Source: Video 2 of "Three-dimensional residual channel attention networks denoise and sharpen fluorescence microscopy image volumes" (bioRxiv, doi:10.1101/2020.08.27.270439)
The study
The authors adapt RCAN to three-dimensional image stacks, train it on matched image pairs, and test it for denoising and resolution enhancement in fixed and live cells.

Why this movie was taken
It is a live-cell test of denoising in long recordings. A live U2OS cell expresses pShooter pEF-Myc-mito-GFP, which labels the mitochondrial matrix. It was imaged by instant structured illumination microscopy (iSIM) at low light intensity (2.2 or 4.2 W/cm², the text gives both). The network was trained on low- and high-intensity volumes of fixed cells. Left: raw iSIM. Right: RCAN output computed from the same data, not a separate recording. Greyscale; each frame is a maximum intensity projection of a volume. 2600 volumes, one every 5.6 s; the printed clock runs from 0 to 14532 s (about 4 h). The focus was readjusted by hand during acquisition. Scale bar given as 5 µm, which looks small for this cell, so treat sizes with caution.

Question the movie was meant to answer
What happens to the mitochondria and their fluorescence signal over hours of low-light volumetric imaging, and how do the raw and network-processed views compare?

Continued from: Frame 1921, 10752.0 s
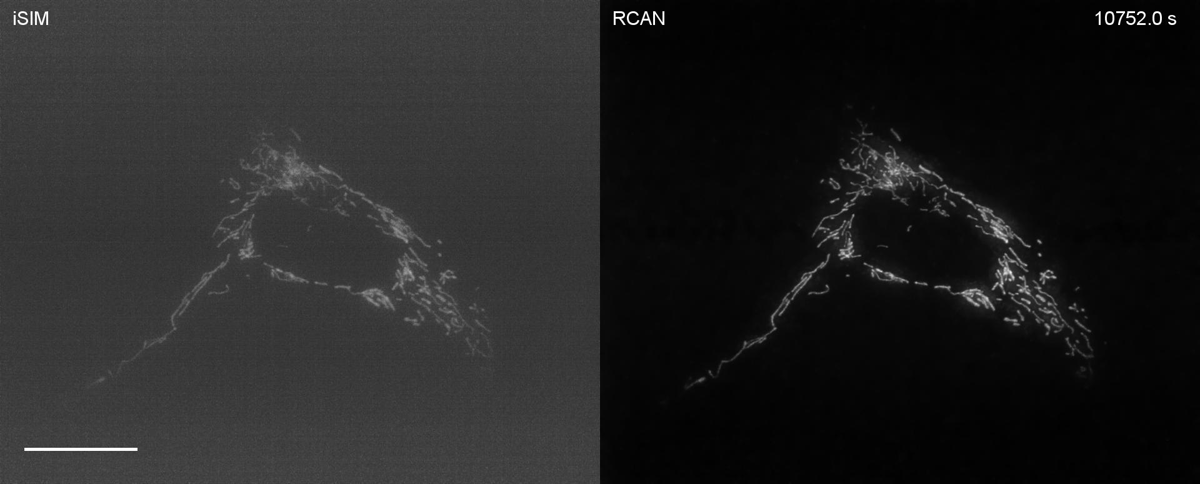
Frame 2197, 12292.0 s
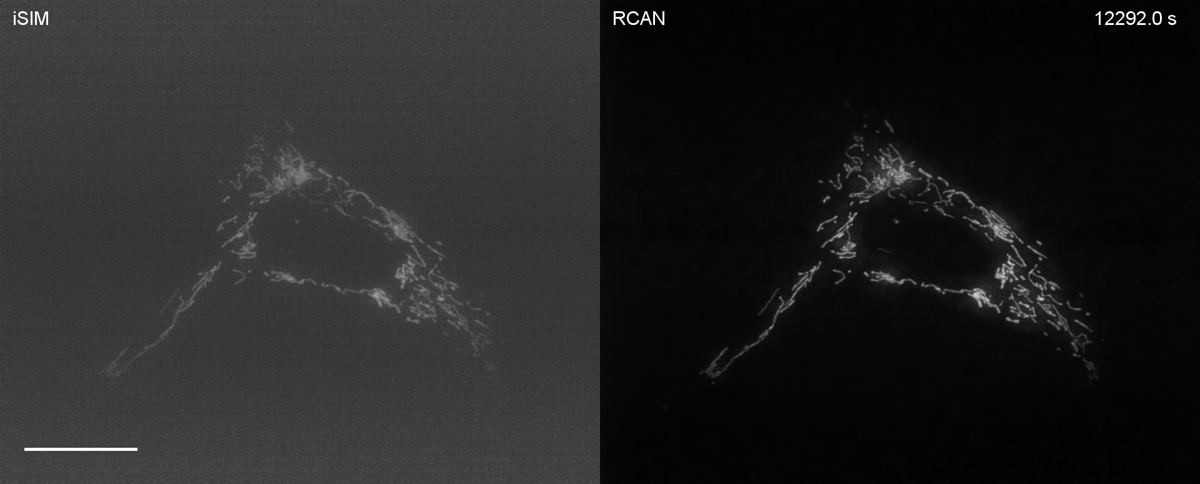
The mitochondria at the far end of the narrow extension keep drawing back toward the cell body. By 11536 s the end group lies clearly closer to the nucleus; by 11788 s it has curled into a loop, which opens into a fork by 12292 s while its position holds. A faint mitochondrion remains near the old tip, just detectable in the raw view when many volumes are averaged, so cytoplasm probably still reaches there. That favours dynein transport or slack over a fully retracted tip. Traffic is not all inward: a tubule reaching from the nucleus's flank at 11256 s appears to detach and lies alongside the extension from about 11536 s, probably carried by kinesin. The hooked piece at the base apparently shifts toward the lower file.

Beneath the nucleus, the file stays broken into short pieces until 11788 s, then forms a thin, nearly continuous bridge by 12040 s, in both views, so the cell can still rebuild this link after more than three hours. The strand over the nucleus now stalls, while a nearby speck becomes dot-like, by rounding or turning end-on. Elsewhere tubules stay slender. Matrix GFP declines slowly, by about 4% here, though focus could contribute.

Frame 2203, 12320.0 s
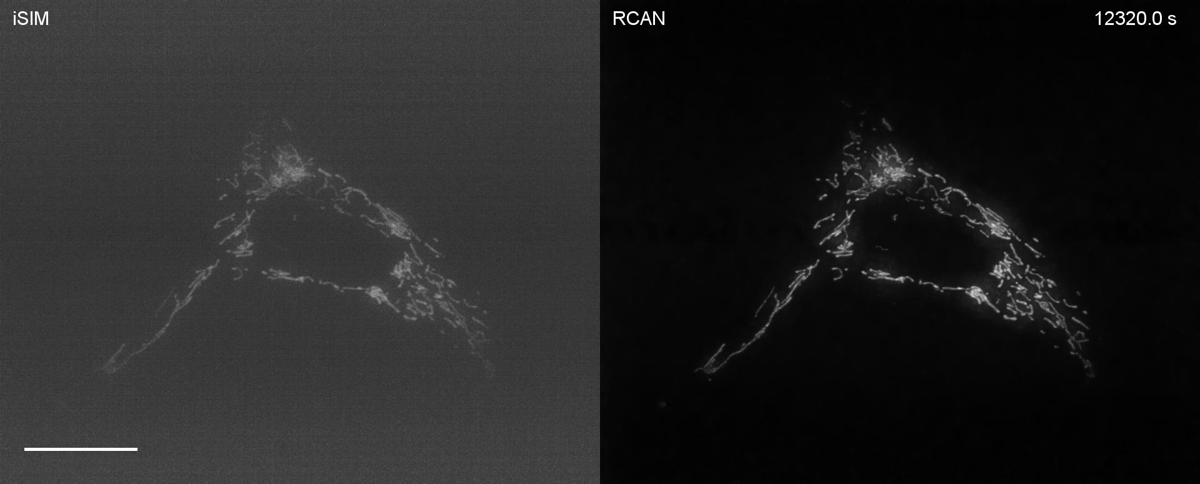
Over these 28 s the mitochondria mainly jostle in place, with no clear rearrangement of the network. Large relocations therefore build up over minutes, while individual tubules flex within seconds, as expected for organelles held on microtubules with only intermittent motor runs.

The clearest changes are small. The speck over the nucleus, which I described as becoming dot-like, now shows a short hook. That weakens lasting rounding and favours a small curved mitochondrion that tilts or shifts in depth, although it is too faint in the raw view to be sure. In the cluster at the near end of the file beneath the nucleus, overlapping pieces resolve into more parallel rods, and a wavy tubule leaving the file's far cluster straightens, probably under motor tension.

The file keeps a small break, so its rebuilt bridge is alignment rather than one proven continuous tubule. The strand over the nucleus remains stalled, and matrix GFP is unchanged.

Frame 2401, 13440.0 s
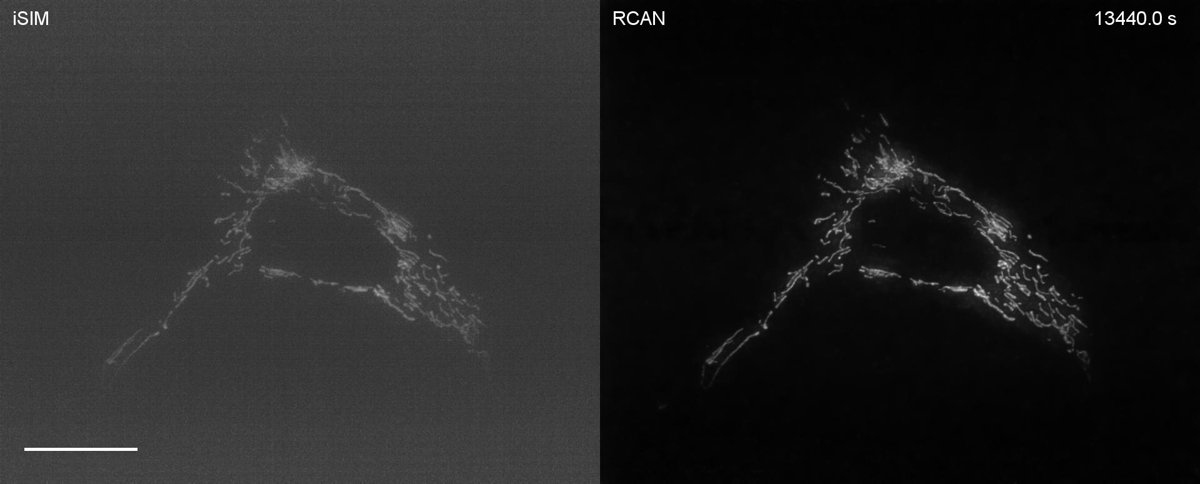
The mitochondria line up along the nuclear border, closing several gaps around it. On the flank nearest the scattered rods, tubules curve along the nucleus from about 12880 s and nearly bridge two clusters by 13440 s. On the opposite flank, clumped rods lengthen into a chain toward the apex, and by 13244 s pieces cross from there to the narrow extension where the hooked piece lay. Along the straight edge, loops give way to a long line. Microtubules skirting the nucleus probably guide these alignments; the major ones also appear in the raw view, though fusion is untested.

The file beneath the nucleus opens near one end, while its far cluster spreads into parallel tubules. The speck over the nucleus becomes a short rod and drifts slightly, further evidence against lasting rounding. At the extension's tip, tubules form an elongated loop reaching slightly outward, and the faint mitochondrion near the old tip is still there, so the membrane tip is not simply retracting.

Tubules stay slender. Matrix GFP falls about 6% in this interval, to roughly 13% below its peak. The loss is strong at the flank by the extension and slight at the apex; even bleaching would dim both alike, so depth or local movement probably adds to it.

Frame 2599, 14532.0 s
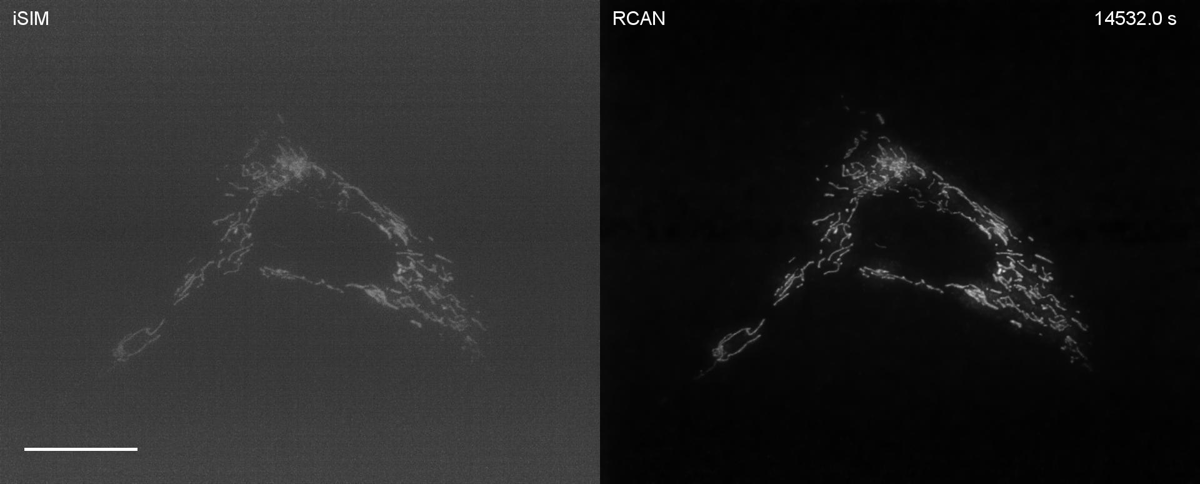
The mitochondria are still remodelling after four hours, without wholesale fragmentation or swelling, so this light dose has not visibly stopped their transport. In the file beneath the nucleus, a middle piece becomes isolated and compacts by 14000 s. A thin, wavy tubule then spans to the cluster nearest the scattered rods by 14364 s, but a gap reopens by 14532 s. Motor pulling with transient fusion or end-to-end contact could explain this.

In the narrow extension, the tip group separates from the base bundle by 14168 s and ends as a rounder loop slightly nearer the nucleus, in both views. A thin tubule trails from this loop toward the old tip from about 14000 s, so inward transport within a persisting extension fits better than a fully retracted tip. Along the straight edge, tubules form longer parallel lines, while the nearby flank link loosens.

The short rod over the nucleus is lost by 13636 s, through movement or leaving the imaged depth; the fainter strand stays. A few bright dots at the flank could be rounded, end-on or overlapping mitochondria. Matrix GFP ends about 17% below its peak yet still twice as bright as at the start, so over four hours the reporter was replenished faster than it was lost, if focus did not create the difference.

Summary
The mitochondria of this U2OS cell stayed mobile for about four hours while keeping one overall layout: a near-ring around the nucleus, an apical cluster, scattered rods and a line in the narrow extension. Motors on microtubules probably supply the movement, with fusion and DRP1-driven fission reshaping the organelles; none of these molecules is labelled. Matrix GFP meanwhile rose about 2.5-fold until near 10000 s, then fell by about 17%. At 0 s, slender tubules and rods leave a gap beneath the nucleus. A file of mitochondria first spans it by 1568 s, then repeatedly breaks and rejoins, and ends with gaps at 14532 s. A tubule over the nucleus divides between 5488 and 5544 s. At the extension's base, a rod and a curled tubule become one loop by 6048 s, which opens by about 7280 s. Later, distal mitochondria lie closer to the nucleus, while a faint one stays near the old tip. Large relocations took minutes, whereas 28 s (12292–12320 s) brought mostly jostling.

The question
Largely answered. The mitochondria keep remodelling without wholesale fragmentation or swelling; connected pieces are no shorter at the end than at the start, though somewhat shorter than around 8000 s. Signal does not run down: raw GFP over the tubules rises smoothly in every region and ends at twice its starting level, while empty background is constant. Synthesis and import outpacing bleaching is the likely reason; chromophore maturation or slow focus change could add, and the movie separates none of them. In the study's high-intensity recording of another cell, tubules are very dim by 168 s. The processed view follows the same curve but with a smaller gain (about 1.9-fold), so its brightness is not a direct measure. Raw iSIM shows the main tubules just above noise; RCAN suppresses background and makes faint tubules and gaps easier to follow. Both show the file, the loop and the 5544 s division. The faintest strands, as around 8400 s, rest largely on network inference. Without an unilluminated control, a respiration readout or a high-intensity reference, the movie proves neither harmlessness nor accuracy.

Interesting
Matrix GFP climbs for nearly three hours and then declines unevenly, most at the flank by the extension. New reporter could outpace bleaching until expression fades or bleaching catches up. The curve is clear, its cause moderately likely. Block translation with cycloheximide, vary the light dose, and image an unilluminated neighbour at intervals.

The file beneath the nucleus re-forms along nearly the same path (about 1568, 3752, 7340 and 12040 s). A stable microtubule bundle could guide it, though a narrow strip of cytoplasm might suffice. Recurrence is clear, cause moderately likely. Co-label tubulin, depolymerise microtubules briefly, and use photoactivatable matrix GFP to test fusion.

Thin tubules project over the nuclear region and detach, from the cluster at one end of the file (3192–3864 and 7672–8400 s) and from the flank group at its other end (10248–10752 s). One meets a speck and later divides, and its fragment reaches the opposite flank by 5852 s. In other cells KIF5B draws out such tubules, which can fuse with neighbours [PMC7478960], and tension can make them break off, in U2OS too [PMC10998583]. This could exchange material across the nucleus. The division is fairly clear, the motor a guess. Image nucleus, microtubules and DRP1 in full volumes at higher signal, then test KIF5B and DRP1 loss.

